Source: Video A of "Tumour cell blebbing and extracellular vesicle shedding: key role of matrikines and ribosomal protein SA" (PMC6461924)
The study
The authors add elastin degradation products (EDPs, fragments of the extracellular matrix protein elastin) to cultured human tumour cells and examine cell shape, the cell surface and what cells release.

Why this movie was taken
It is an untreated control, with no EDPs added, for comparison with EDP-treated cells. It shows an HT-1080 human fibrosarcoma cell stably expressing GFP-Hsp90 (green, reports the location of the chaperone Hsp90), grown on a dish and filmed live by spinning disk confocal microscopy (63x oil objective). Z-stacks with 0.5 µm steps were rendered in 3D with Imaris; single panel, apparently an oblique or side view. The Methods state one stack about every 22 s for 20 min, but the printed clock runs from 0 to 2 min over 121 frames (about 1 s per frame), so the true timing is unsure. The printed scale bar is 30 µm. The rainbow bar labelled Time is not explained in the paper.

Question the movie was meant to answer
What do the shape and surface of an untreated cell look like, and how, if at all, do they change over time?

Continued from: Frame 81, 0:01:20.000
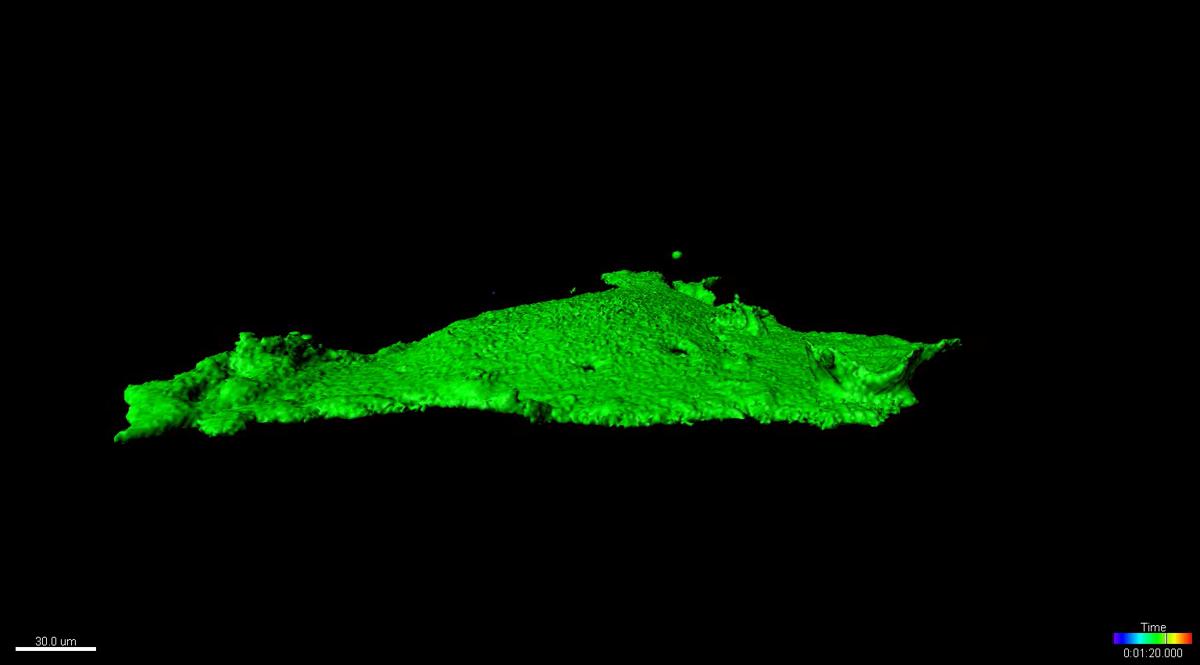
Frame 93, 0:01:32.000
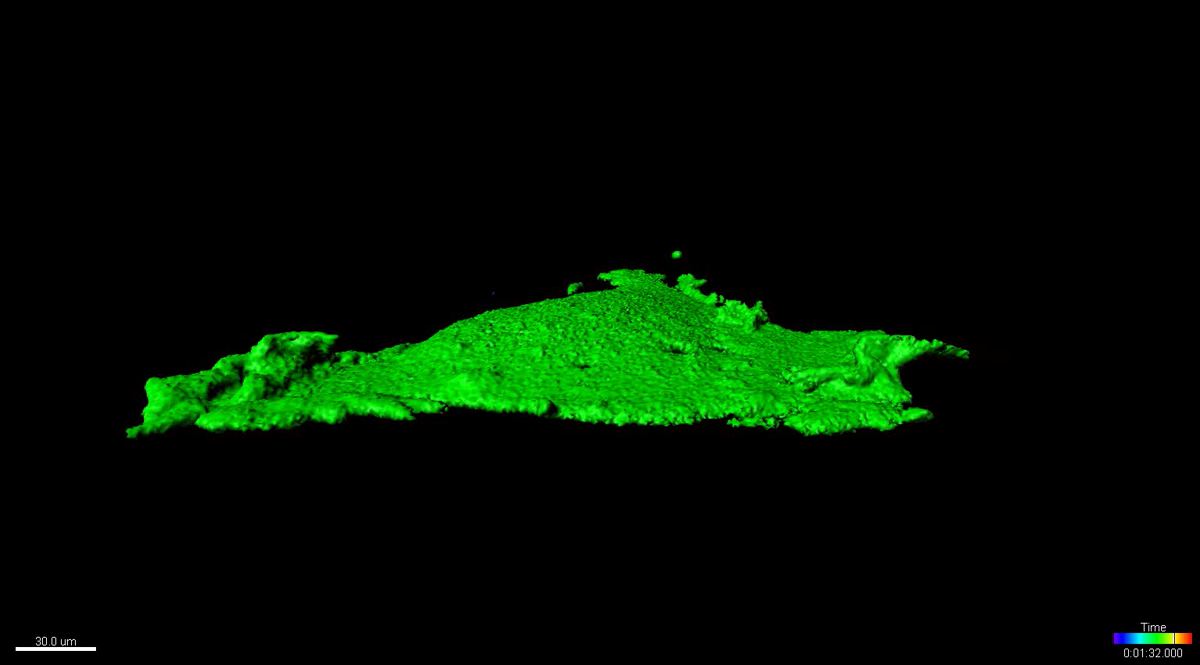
The cell draws in its long process while extending a new lamella along the near flank beside it, shifting protrusion rather than stopping it. The process shortens fairly steadily, its upper point by about 7 µm and its lower tip by about 4 µm on the printed bar. The tip I thought was anchored is therefore slipping, probably as its adhesion yields to myosin tension. Near its base, a small lobe broadens, a second ragged patch appears beside it, and the two merge into a continuous skirt, probably by actin assembly. The far-side ruffle consolidates into a smooth crest leaning toward the hump.

At the branched end, the curled rim folds rearward into ridges while a fresh sheet pushes out beneath it. The sheet's tip advances by about 13 µm, mostly early, first as a thin spike that then thickens, and passes the edge above it. This repeats the earlier ruffle cycle and supports rearward transport of unanchored lamella.

Beside the hump's crest, a speck grows in place into a lobe, more like the edge of a far-side fold than shedding. The main speck and hump stay put, with no clear blebs.

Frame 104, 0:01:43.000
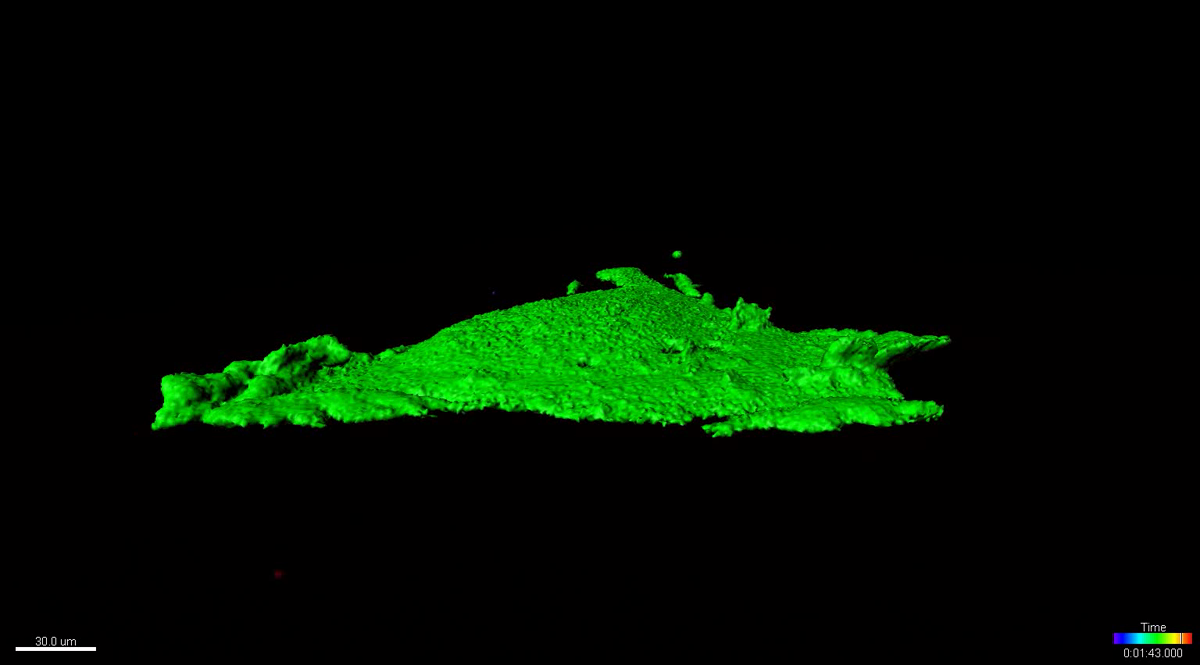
The cell keeps its protrusion in a low sheet at the branched end while it withdraws its long process and upper arm. The fresh sheet I described last time advances only about 4 µm on the printed bar but spreads back along the near flank as a long, ragged fringe, probably lamellar actin assembly along its whole edge. Above it, the folded ridges break up and flatten into the surface, as expected of disassembling ruffles, and the upper arm's thin tip draws back unevenly by about 7 µm.

The blunt end of the long process shortens fairly steadily, by about 6 µm, as continued myosin pull would do. The fine spike at its foot vanishes, returns and vanishes again late in the interval. Such flicker suggests a thin thread of cytoplasm passing above and below the surface threshold, so its loss does not show an adhesion giving way. The far-side crest sinks and turns lumpy.

This looks more like tail withdrawal behind a front, but the hump has not moved, so net migration is unproven. Folds behind the hump separate into pieces, probably thin links falling below threshold. No rounded blebs or clear release appear.

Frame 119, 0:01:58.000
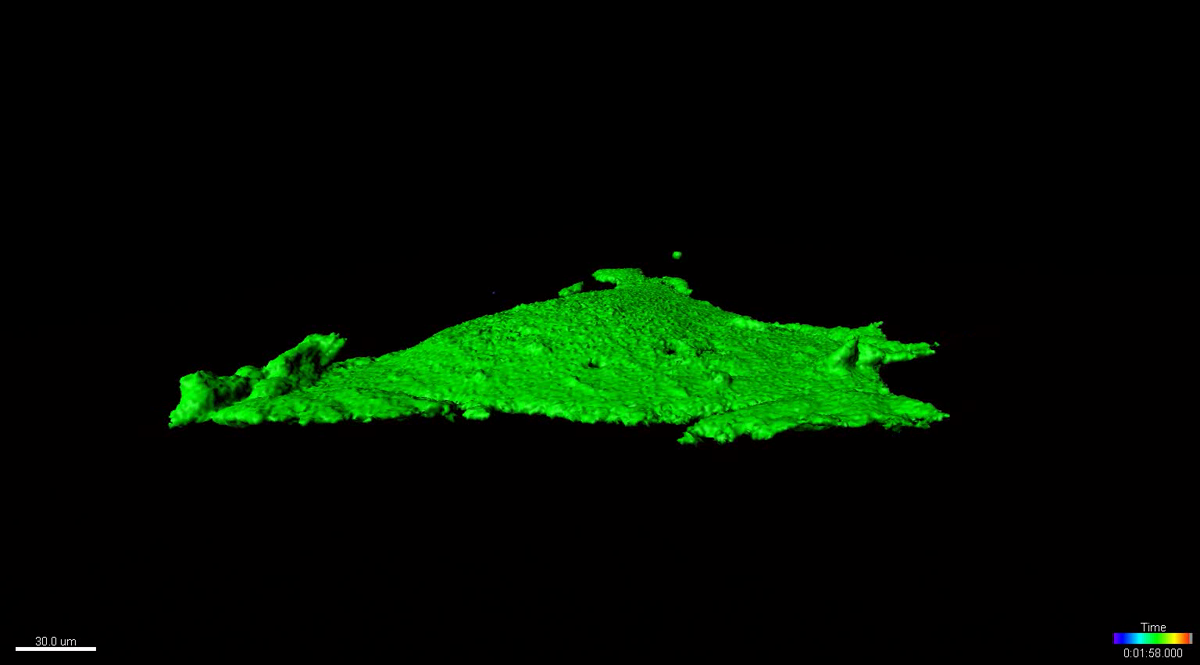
The cell keeps drawing in its long process while its low sheet at the branched end spreads sideways more than forward. The blunt end of the process retracts fairly steadily, by about 6 µm on the printed bar, consistent with continued myosin pull; its fine spike reappears briefly early on and is then gone. The sheet's tip gains only about 2 µm, but its ragged margin creeps roughly 10 µm back along the near flank, probably by lamellar actin assembly. With the hump still in place, net migration remains unproven.

Dorsal ruffles above the sheet collapse. The upright fold thins into a hook, leans over and sinks into the surface, while the ridges at the upper arm's base condense into one small peak. That arm thins to a spike whose tip jumps out and back by up to about 11 µm and ends about 4 µm shorter. The spike is probably thin enough to cross the surface threshold, so a sudden release of a tip attachment is not established.

Of the pieces behind the hump, one rejoins the crest, supporting a thin link near threshold rather than shedding; another beside the hump still looks separate. The untreated cell keeps remodelling through ruffles and lamellae, without clear blebs or release.

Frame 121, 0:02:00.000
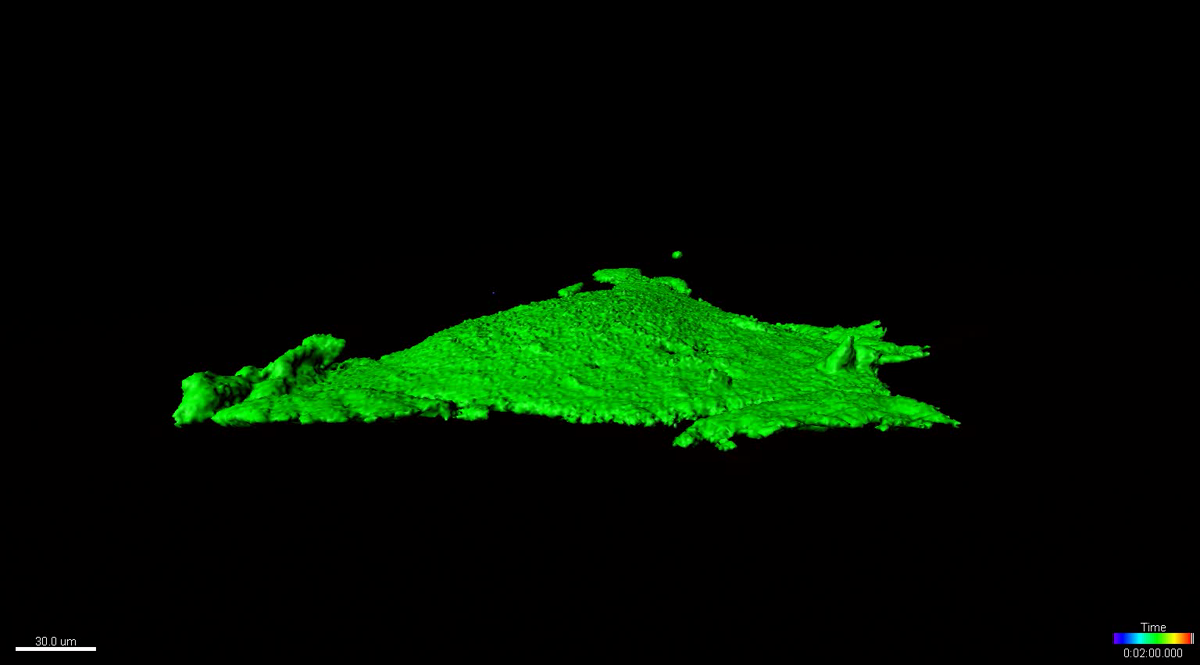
The untreated cell keeps pushing its low sheet forward while its long process goes on yielding. Over these last two frames, the lower arm's tip first holds, then sharpens and gains about 4 µm on the printed bar, and the ragged margin creeps back a little farther along the near flank, probably by continued actin assembly. The long process shortens by about 2 µm. The upper arm's fine tip reappears and is lost again one frame later, which again looks like a thin thread near the surface threshold. The narrow peak at the arm's base stays upright, perhaps the start of another ruffle.

A small clump appears beneath the flank margin only at the end. It is probably thin lamella near the threshold, but one frame cannot rule out release. One piece beside the hump still looks largely separate.

The control thus ends with ruffles and lamellae forming and folding around a stable hump. No rounded blebbing is clear, and net migration remains unproven.

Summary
This untreated HT-1080 cell keeps a stable central hump, probably over the nucleus, while its margins protrude, fold and retract. GFP-Hsp90 reports cytoplasmic shape; actin, myosin and adhesions are unlabelled, so their roles are inferred from other migrating cells.

From 0:00 to about 0:39 the long process lengthens intermittently, and until about 0:34 the lower arm broadens into a lamella. Between 0:34 and 0:58 the lower arm's sheet lifts, folds back and retracts, while the process stops extending. Around 0:58 new lamellae appear beside the process, which then shortens gradually to the end, by about 29 µm on the printed bar. From 1:09 to 1:43 the lower arm repeats a cycle: its sheet folds rearward, a sheet spreads beneath, and the old ruffle sinks. From 1:20 to 2:00 low sheets spread along the near flank.

By 2:00 the process tip is back near its starting position and the branched end reaches slightly less far than at the start, so the cell remodelled extensively without clear net migration. Two other movies of this study, one untreated and one EDP-treated, also print exactly one second per frame, so the clock probably counts frames. On the printed scale these movements would be implausibly large and fast, so sizes and rates are provisional.

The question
The movie answers the question partly. The untreated cell is spread, elongated and many-armed, with a smooth-contoured, finely grained hump and thin, ragged margins (0:00). Two small pits open on the hump by 0:09 and last to the end, one drifting about 10 µm toward the hump's centre; they may be vacuoles that exclude Hsp90. The margins change continuously: process and lower arm extend by 0:26, overlapping folds form at 0:58, a thick ruffle stands beside the process at 1:32, and a shorter process with low flank sheets remains at 2:00. Protrusions are sheets, folds and spikes; no clear rounded blebs appear, and release is not convincingly seen. The same kind of rendering shows plain rounded blebs on an EDP-treated cell of this study, so large blebs would have been visible here. In other work, only 0 to 5% of untreated HT1080 cells bleb spontaneously and the rest show lamellipodia and ruffles (PMC10778383), so this cell looks typical.

It cannot settle fine surface texture, small vesicles or true rates, because rendering thresholds, viewing angle and uncertain timing limit these. One cell cannot represent the population or establish an EDP effect.

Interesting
First, both ends extend up to about 0:34, and both have stalled or retracted by 0:50. This could mean that membrane tension or contractility couples distant fronts. Confidence is low, since one cycle could be coincidence. Tracking both ends in many cells, with a tension probe and myosin inhibition, would test it.

Second, the lower arm repeatedly folds a sheet rearward while another spreads beneath, at first by filling out a lasting spike (0:58 to 1:43). This suggests a persistent local site of actin assembly with weak adhesion; in other cells, ruffling has been explained as a result of inefficient lamellipodial adhesion (PMC11507850). Confidence is moderate for the cycle, low for the cause. Imaging LifeAct and paxillin during Arp2/3 inhibition would test it; fluid-phase dextran would show whether folding ruffles take up medium.

Third, thin tips behave in two ways. The lower arm's leading spur sharpens, then recoils near 0:50 and does not return, as a failing adhesion would. The fine tips of the process (1:40 to 1:46) and the upper arm (1:43 to 2:00) vanish and reappear, so they more likely cross the surface threshold. Confidence in adhesion failure is low to moderate, and rests on the spur alone. Membrane and paxillin labels, with traction force microscopy, would distinguish these.

